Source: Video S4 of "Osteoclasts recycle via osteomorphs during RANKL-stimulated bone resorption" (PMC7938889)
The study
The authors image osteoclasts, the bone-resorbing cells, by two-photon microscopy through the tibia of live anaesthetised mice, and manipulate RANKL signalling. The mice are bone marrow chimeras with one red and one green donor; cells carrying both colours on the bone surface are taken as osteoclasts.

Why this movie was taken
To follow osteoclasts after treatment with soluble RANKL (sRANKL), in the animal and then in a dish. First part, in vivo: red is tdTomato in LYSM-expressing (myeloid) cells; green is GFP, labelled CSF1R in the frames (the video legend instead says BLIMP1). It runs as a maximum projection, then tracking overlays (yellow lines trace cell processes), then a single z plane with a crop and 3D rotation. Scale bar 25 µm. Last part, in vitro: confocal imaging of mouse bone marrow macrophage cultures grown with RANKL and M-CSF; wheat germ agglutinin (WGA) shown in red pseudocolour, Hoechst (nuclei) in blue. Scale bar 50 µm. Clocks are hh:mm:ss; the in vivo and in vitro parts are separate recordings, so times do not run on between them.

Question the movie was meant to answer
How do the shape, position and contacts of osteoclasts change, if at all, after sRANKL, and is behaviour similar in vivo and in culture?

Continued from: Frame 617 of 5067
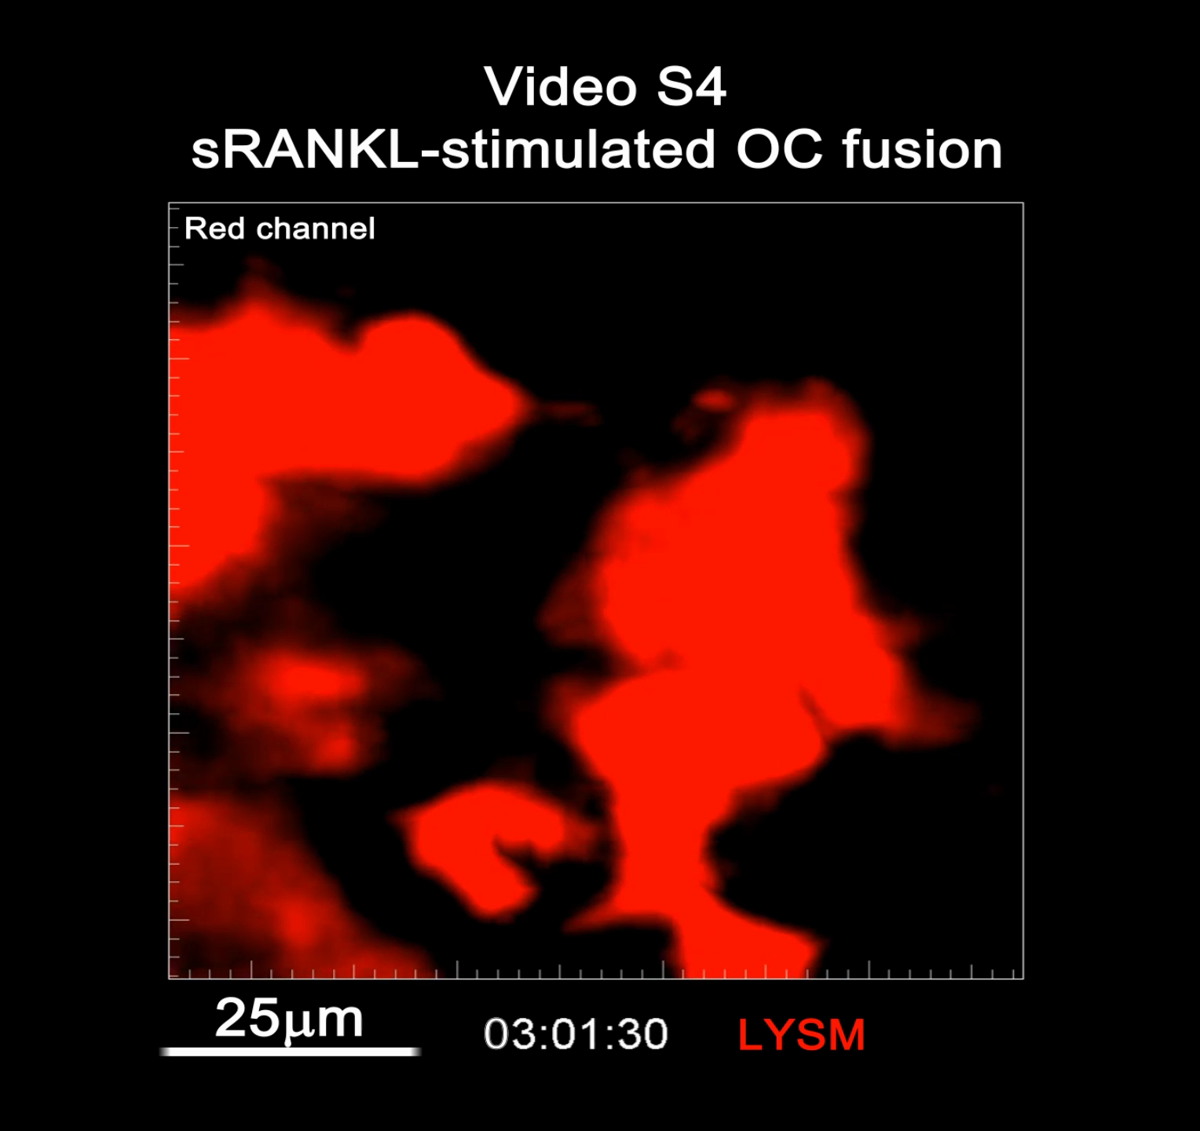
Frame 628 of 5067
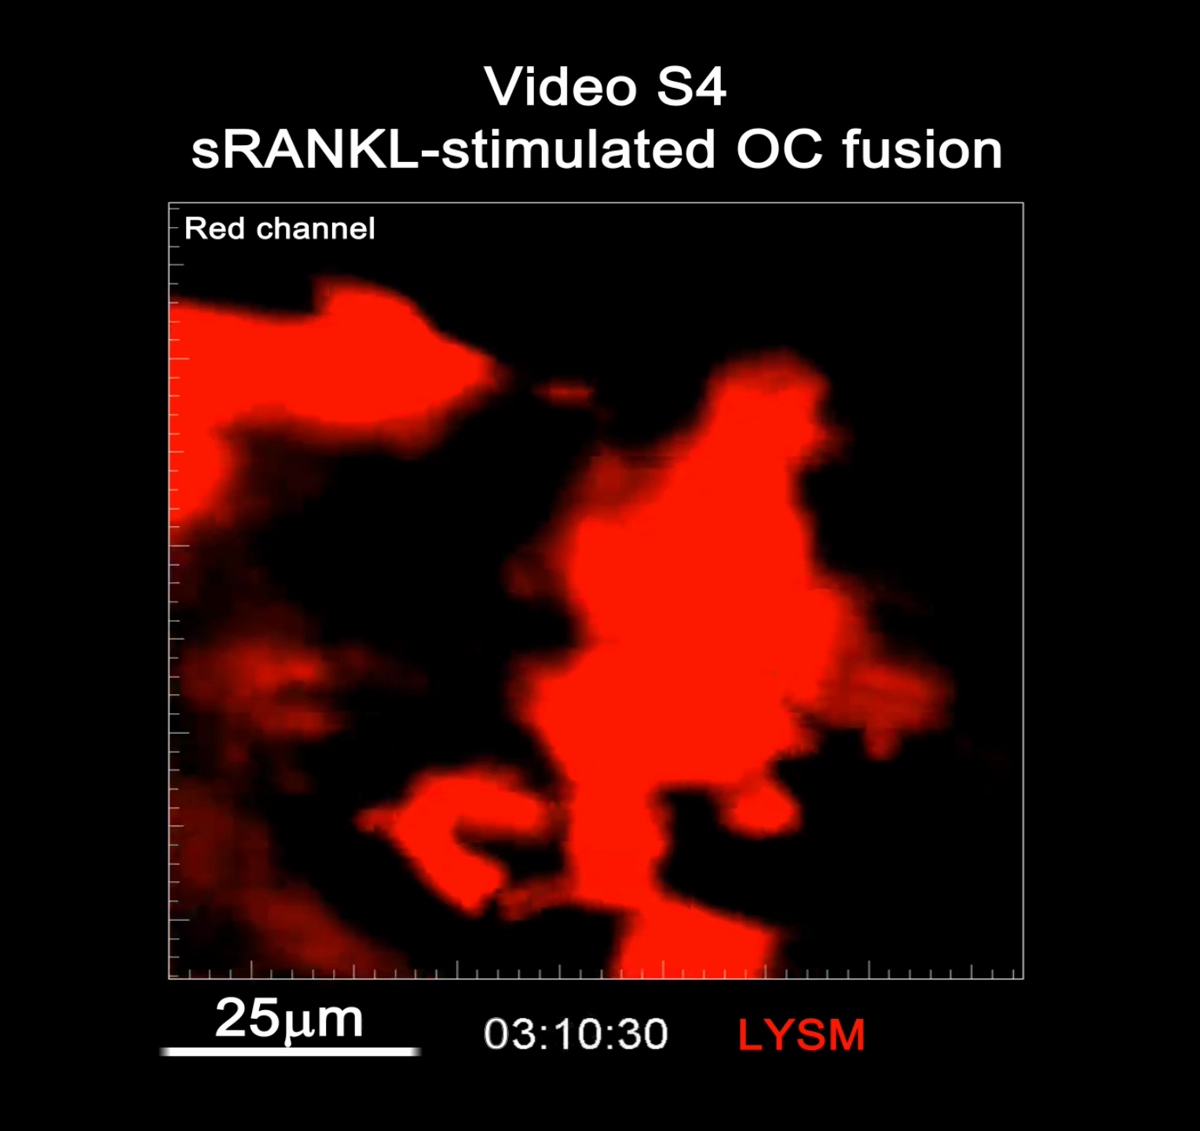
The two osteoclasts stay broadly joined, and the clefts at their border close again, but this is a return to an earlier state rather than a new stage. The cleft between the lower cell and the upper cell's corner is gone by 3:06:00, and the opposite cleft shrinks to a shallow notch. At 3:10:30 tdTomato runs unbroken across a waist about 19 µm wide, of which some 16 µm is fully bright. The waist was already this wide at 2:31:30 and 2:54:00, so the border opens and closes around a lasting junction. Pore widening could look like this, as could adhesion. Every cell shifts by about 4 µm and unrelated tissue at the field edge loses half its signal in the same step, so a change in depth explains at least part of the closure; saturated tdTomato could also hide a thin membrane.

The bulb about 7 µm wide on a short neck beneath the lower cell is back at 3:06:00. It was seen from 2:46:30 to 2:54:00 and then lost, so it is probably an older protrusion that moves in and out of depth. The upper cell's corner extends a faint, broad lobe. The column's side spike reaches almost to the C-shaped body through a faint strand, a possible new contact rather than evidence of fusion.

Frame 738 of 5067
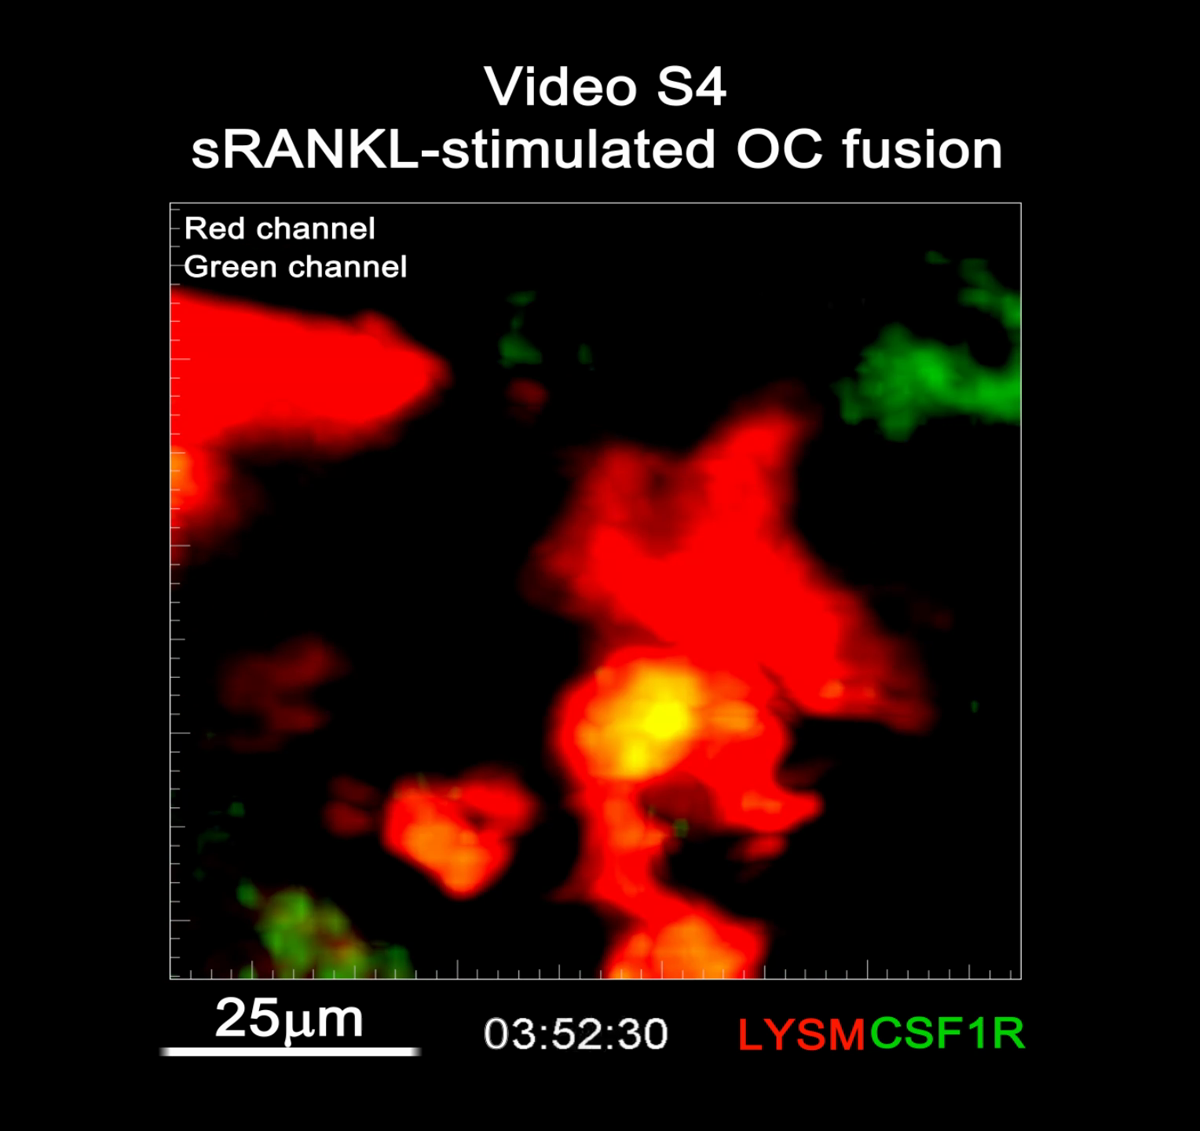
The two osteoclasts remain joined at a waist, and GFP cannot say whether their contents have mixed. A cleft re-enters one side of the waist and is clear at 3:25:30, then only partly closes, leaving roughly 12 µm of bright tdTomato. With GFP shown at 3:52:30, its signal is concentrated in the lower cell and stops near this boundary, with none detectable in the upper body. But GFP also leaves about two thirds of the lower cell's own area empty, and at time zero, before any contact, it already filled only a compact patch, about an eighth of that cell. A reporter that does not spread through its own cell cannot test an opening into the next. In another movie of this study, GFP likewise stays in three separate patches inside one body the authors outline as fused. GFP has, however, become about three times stronger in the lower cell while a GFP-only neighbour stays about as bright, probably through more expression, uptake or a change in depth.

Both cells keep remodelling. The upper cell's blunt end narrows to a point while its corner lobe enlarges. The lower cell's bulb merges into a hooked process, and the column thins, probably through local contraction and cytoplasmic flow. The C-shaped body and the material below the column carry both labels, fitting osteoclasts or pieces of one, though their contacts with the column do not prove fusion.

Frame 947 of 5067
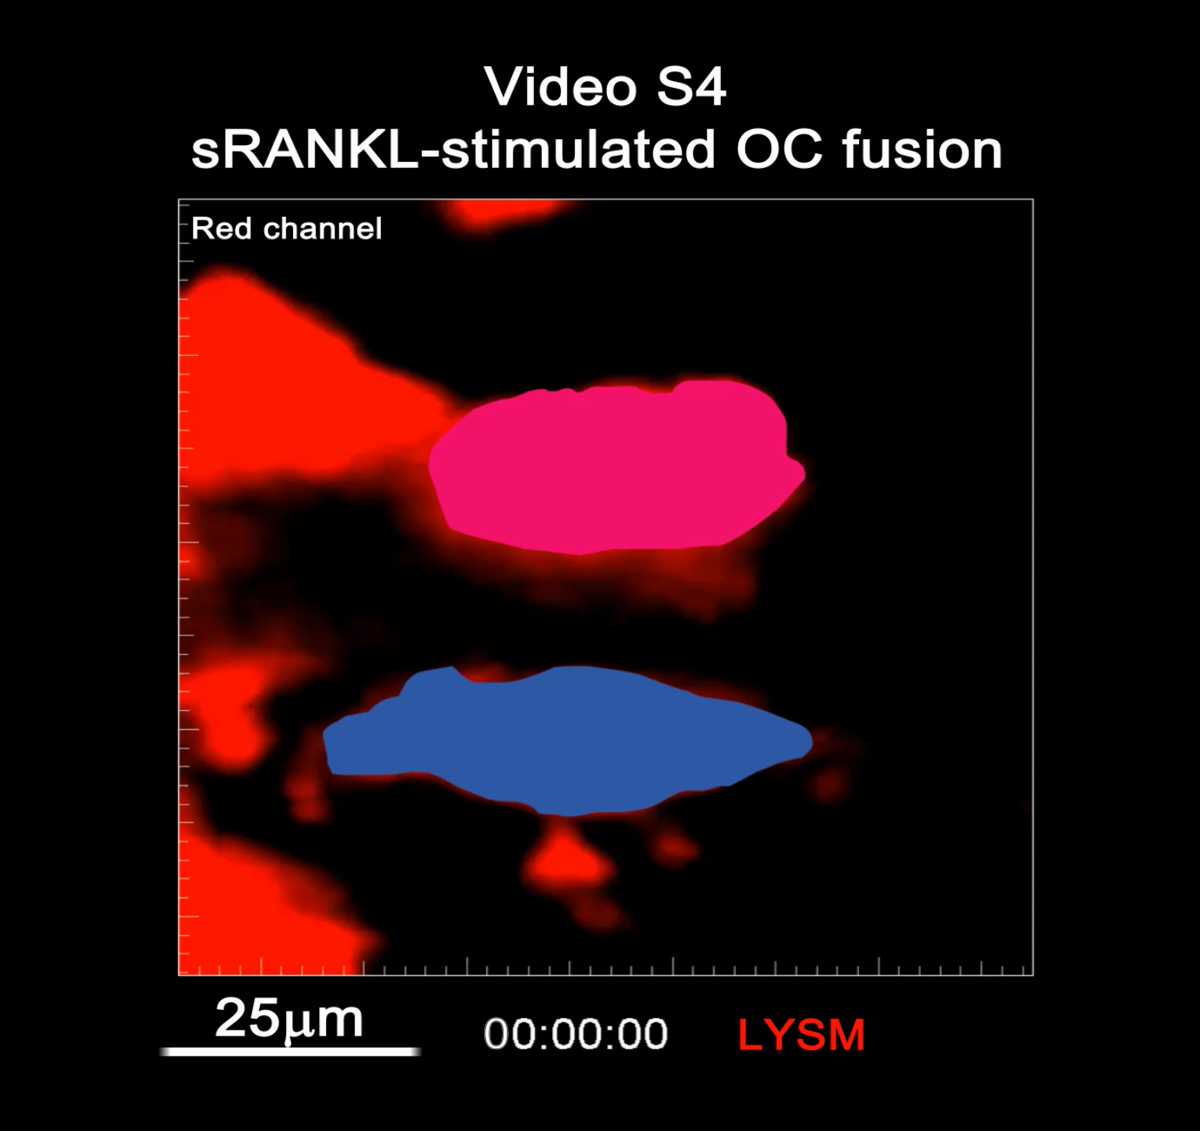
The cells have not reversed or separated again. The recording restarts at time zero, and the authors now mark the two osteoclasts so their fates can be followed as individuals. "Fate mapping" here means tracing each cell's outline over time, not genetic lineage tracing, and the fills are drawn masks rather than reporters of cytoplasmic mixing.

The masks treat the pair as two separate cells about 11 µm apart at their closest. The upper mask omits the faint tdTomato-positive lobe on the flank facing its partner, probably a thin or out-of-focus part of the same cell and the place where the approaching process later brightens. The lower mask likewise leaves out the protrusions or fragments along its underside. The upper cell's border with its pointed neighbour is the authors' judgement, since tdTomato is nearly continuous there. A later shared mask would therefore record their interpretation of fusion, and would not settle the uneven GFP at 3:52:30.

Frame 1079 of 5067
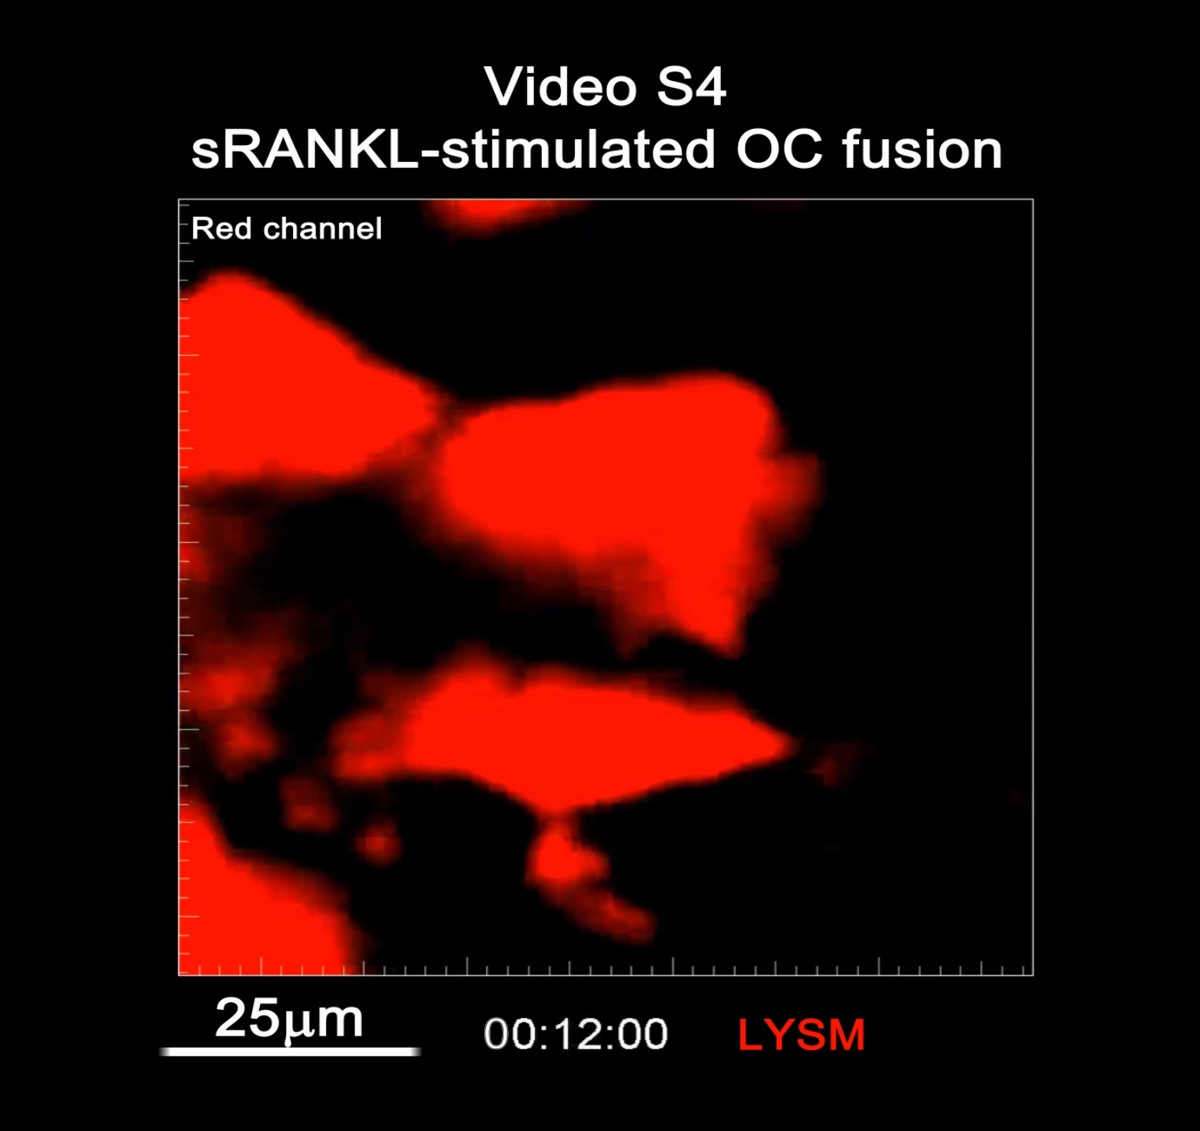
The upper osteoclast builds its process in two steps: the edge advances first, then the protrusion fills. This is the opening approach replayed without masks, so it is not a second event. The tip moves about 3 µm toward the lower cell by 6 minutes but less than 1 µm more by 12 minutes, while tdTomato brightens and broadens behind it. Probably a thin actin-driven lamella leads and cytoplasm follows, though thickening or a shift in depth could look similar. The process grows within the faint flank lobe that the mask omitted, which supports that lobe being part of the upper cell. A second, fainter tip beside it suggests a branched front, still separated from the lower cell by a few micrometres.

The lower cell's underside process is joined by a stalk as early as 1:30, then its stalk narrows while its far end elongates. Meanwhile, a notch marks the upper cell's border with its pointed neighbour, which favours contact there over shared cytoplasm.

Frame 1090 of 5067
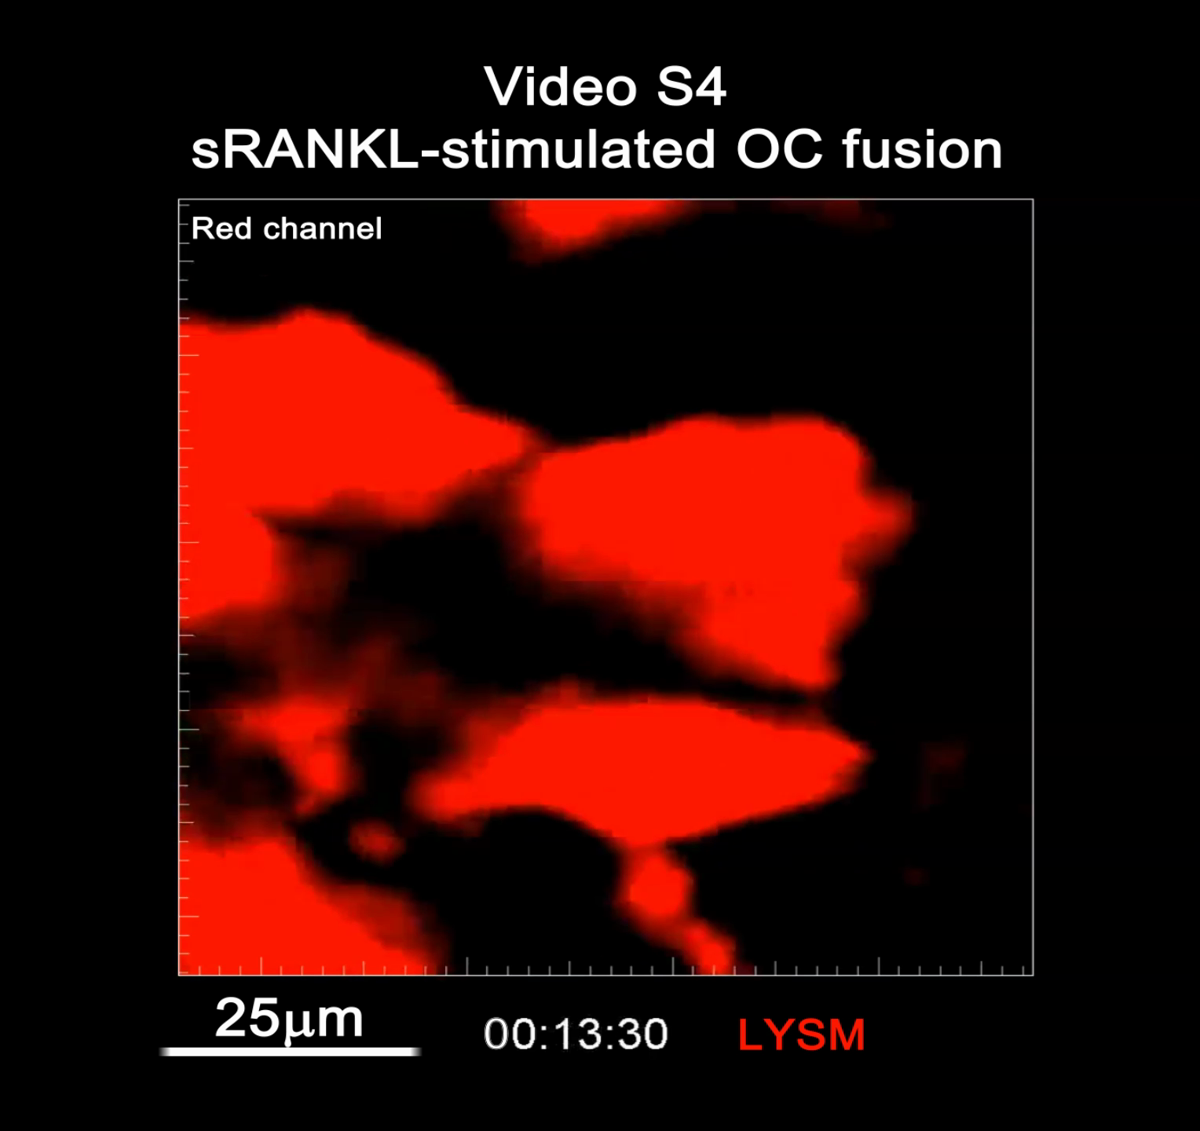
The lower osteoclast may now help close the gap, so the approach is perhaps not the upper cell's work alone. Once a shared tissue drift of about 9 µm is removed, the upper cell's tip has barely advanced, yet the gap beneath it narrows from about 4 to 2 µm. The lower cell's tapered end has become blunter, and its facing edge has risen by roughly 1.5 µm. Local actin-driven spreading or cytoplasm filling that end could do this. The two membranes remain visibly separate.

The upper cell fills the notch between its two tips, making one broad wedge. The branched front I described at 12 minutes was therefore brief, probably an early stage of a single widening protrusion. That would enlarge the surface available for contact.

The upper cell's side lobe, the lower cell's foot and its underside process all brighten in this same step, so a change in depth probably exaggerates the filling. The notch with the pointed neighbour persists, which again argues against shared cytoplasm there.

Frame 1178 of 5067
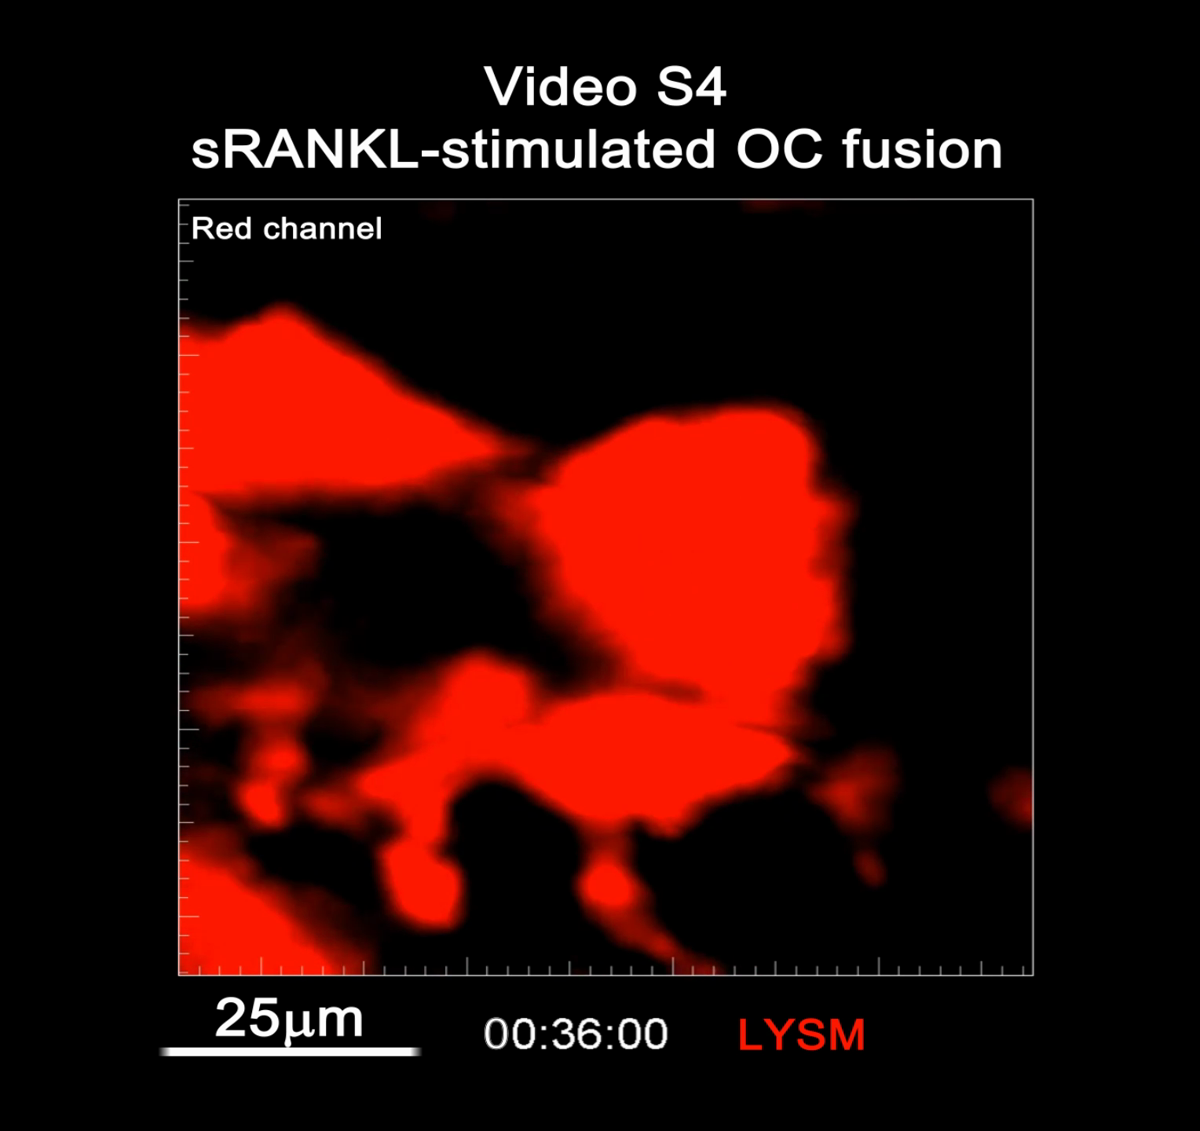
The upper osteoclast's process now reaches the lower cell, slowly and at a narrow tip first. The wedge sharpens and the remaining 2 µm gap fades between 18 and 28.5 minutes. By 31.5 minutes tdTomato spans it. At 36 minutes the contact is still only a few micrometres wide, with thin clefts on both sides. This looks like local adhesion, probably with actin pressing the membranes together; it does not show cytoplasmic mixing.

The lower cell remodels its opposite end as well. A small bulb on a stalk appears by 18 minutes, waxes and wanes, then becomes about 7 µm wide by 36 minutes, while a lobe builds on the side facing the upper cell. Cytoplasm probably flows into these branches.

The upper cell's rounding, its weakening contact with the pointed neighbour and the last bulb growth arrive together as another cell nearly vanishes, so a depth change probably exaggerates them.

